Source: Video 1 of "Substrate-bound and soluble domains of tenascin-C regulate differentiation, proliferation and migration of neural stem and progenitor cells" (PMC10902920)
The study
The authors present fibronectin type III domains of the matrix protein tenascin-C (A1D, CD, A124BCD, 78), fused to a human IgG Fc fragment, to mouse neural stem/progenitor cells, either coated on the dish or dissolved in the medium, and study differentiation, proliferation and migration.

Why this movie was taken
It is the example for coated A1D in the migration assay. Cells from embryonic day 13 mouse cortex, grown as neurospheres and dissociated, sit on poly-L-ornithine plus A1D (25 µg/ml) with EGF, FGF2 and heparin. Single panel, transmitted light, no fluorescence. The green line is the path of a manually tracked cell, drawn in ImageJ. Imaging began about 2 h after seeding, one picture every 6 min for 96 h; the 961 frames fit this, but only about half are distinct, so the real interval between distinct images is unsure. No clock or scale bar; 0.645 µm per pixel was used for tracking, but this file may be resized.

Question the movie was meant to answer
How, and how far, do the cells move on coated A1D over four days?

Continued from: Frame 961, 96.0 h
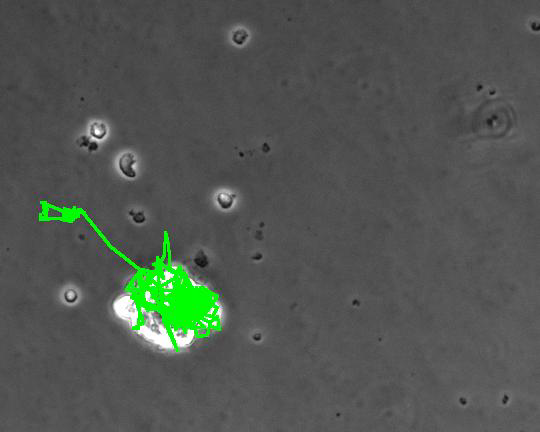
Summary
Neural progenitors extend actin-driven processes and probably pull their bodies forward with myosin, but lasting travel also needs stable polarity and substrate grip. Here protrusion worked, while polarity and grip rarely lasted. Mostly single, rounded cells at 0 h probed and withdrew for about 40 h, and many became dark remnants. Contact did not prevent death: the tracked cell's neighbour died beside it by 9.0 h, a paired cell by 15.2 h, and cluster members later. The touching group compacted instead, as expected when cell–cell adhesion exceeds substrate adhesion.

The tracked cell stayed within about two diameters of its start until 41.6 h, then reached the cluster by 42.0 h. From then on, the path mostly followed cluster rearrangement. The cluster probably took in a neighbour at 63.8 h, lost two dead cells at 67.4 h, fused with a second group at about 77.5–78.3 h, and afterwards pivoted and shifted back and forth until 96.0 h. Meanwhile loose cells and corpses repeatedly crossed the field, nearly always in one direction. One probable division appeared by 4.4 h; later two-lobed stages went back to one body, so aggregate growth that could be followed came from merging.

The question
The movie answers this partly. On coated A1D, the cells mostly probe, shuttle over about one cell diameter and aggregate, with little persistent directional crawling. The tracked path ends about five to six original cell diameters from its start. Nearly all of that comes from the jump between 41.6 and 42.0 h; 72.8–96.0 h show a long path with little further gain. The distance in micrometres is uncertain because the file may be resized. The jump may be drift or sliding, and the cell's identity within the cluster is unverified.

The authors' companion movie on poly-ornithine alone looks similar: its tracked cell stays within about one diameter for some 54 h, single cells become remnants, and a tangled path follows once cells have grouped. One movie per condition cannot measure an A1D effect, but nothing here is clearly peculiar to A1D.

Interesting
First, free bodies travel about three to five cell diameters in 12 min, mostly away from the side where the track began (37.0–37.6, 44.8–45.2, 67.4–67.8, 74.6–75.6 and 82.2–83.0 h). Living cells and corpses move alike, which points to fluid drift. Manual tracks may therefore mix detachment with migration. The aggregate also swings by its own width and returns (90.0–90.8 h), so flow acting on a tethered mass and contractile recoil both remain possible. Confidence is high for the movement and moderate for drift. Tracer beads, myosin inhibition and laser cutting of tethers would separate these.

Second, living cells hold on to dead neighbours from about 8 h, carry them around their rims, and can lose them: two swollen corpses on the cluster come free at 67.4 h and drift away. A ragged remnant is also smaller and smooth after a living body covers it at 60–62 h. Confidence is high for carrying and shedding and low for engulfment. Membrane labels, a pH-sensitive dye and confocal imaging would test it.

Third, the far-right progenitor becomes two equal touching bodies and then one again at 36.6 h and 49.0–49.6 h; the cluster shows similar profiles at 73.0 h. Divisions may start and reverse, which would help explain why surviving cells enlarge while numbers do not rise, or adherent daughters may restack. Confidence is high for the shapes and low for the cause. A nuclear label with a membrane marker would decide.

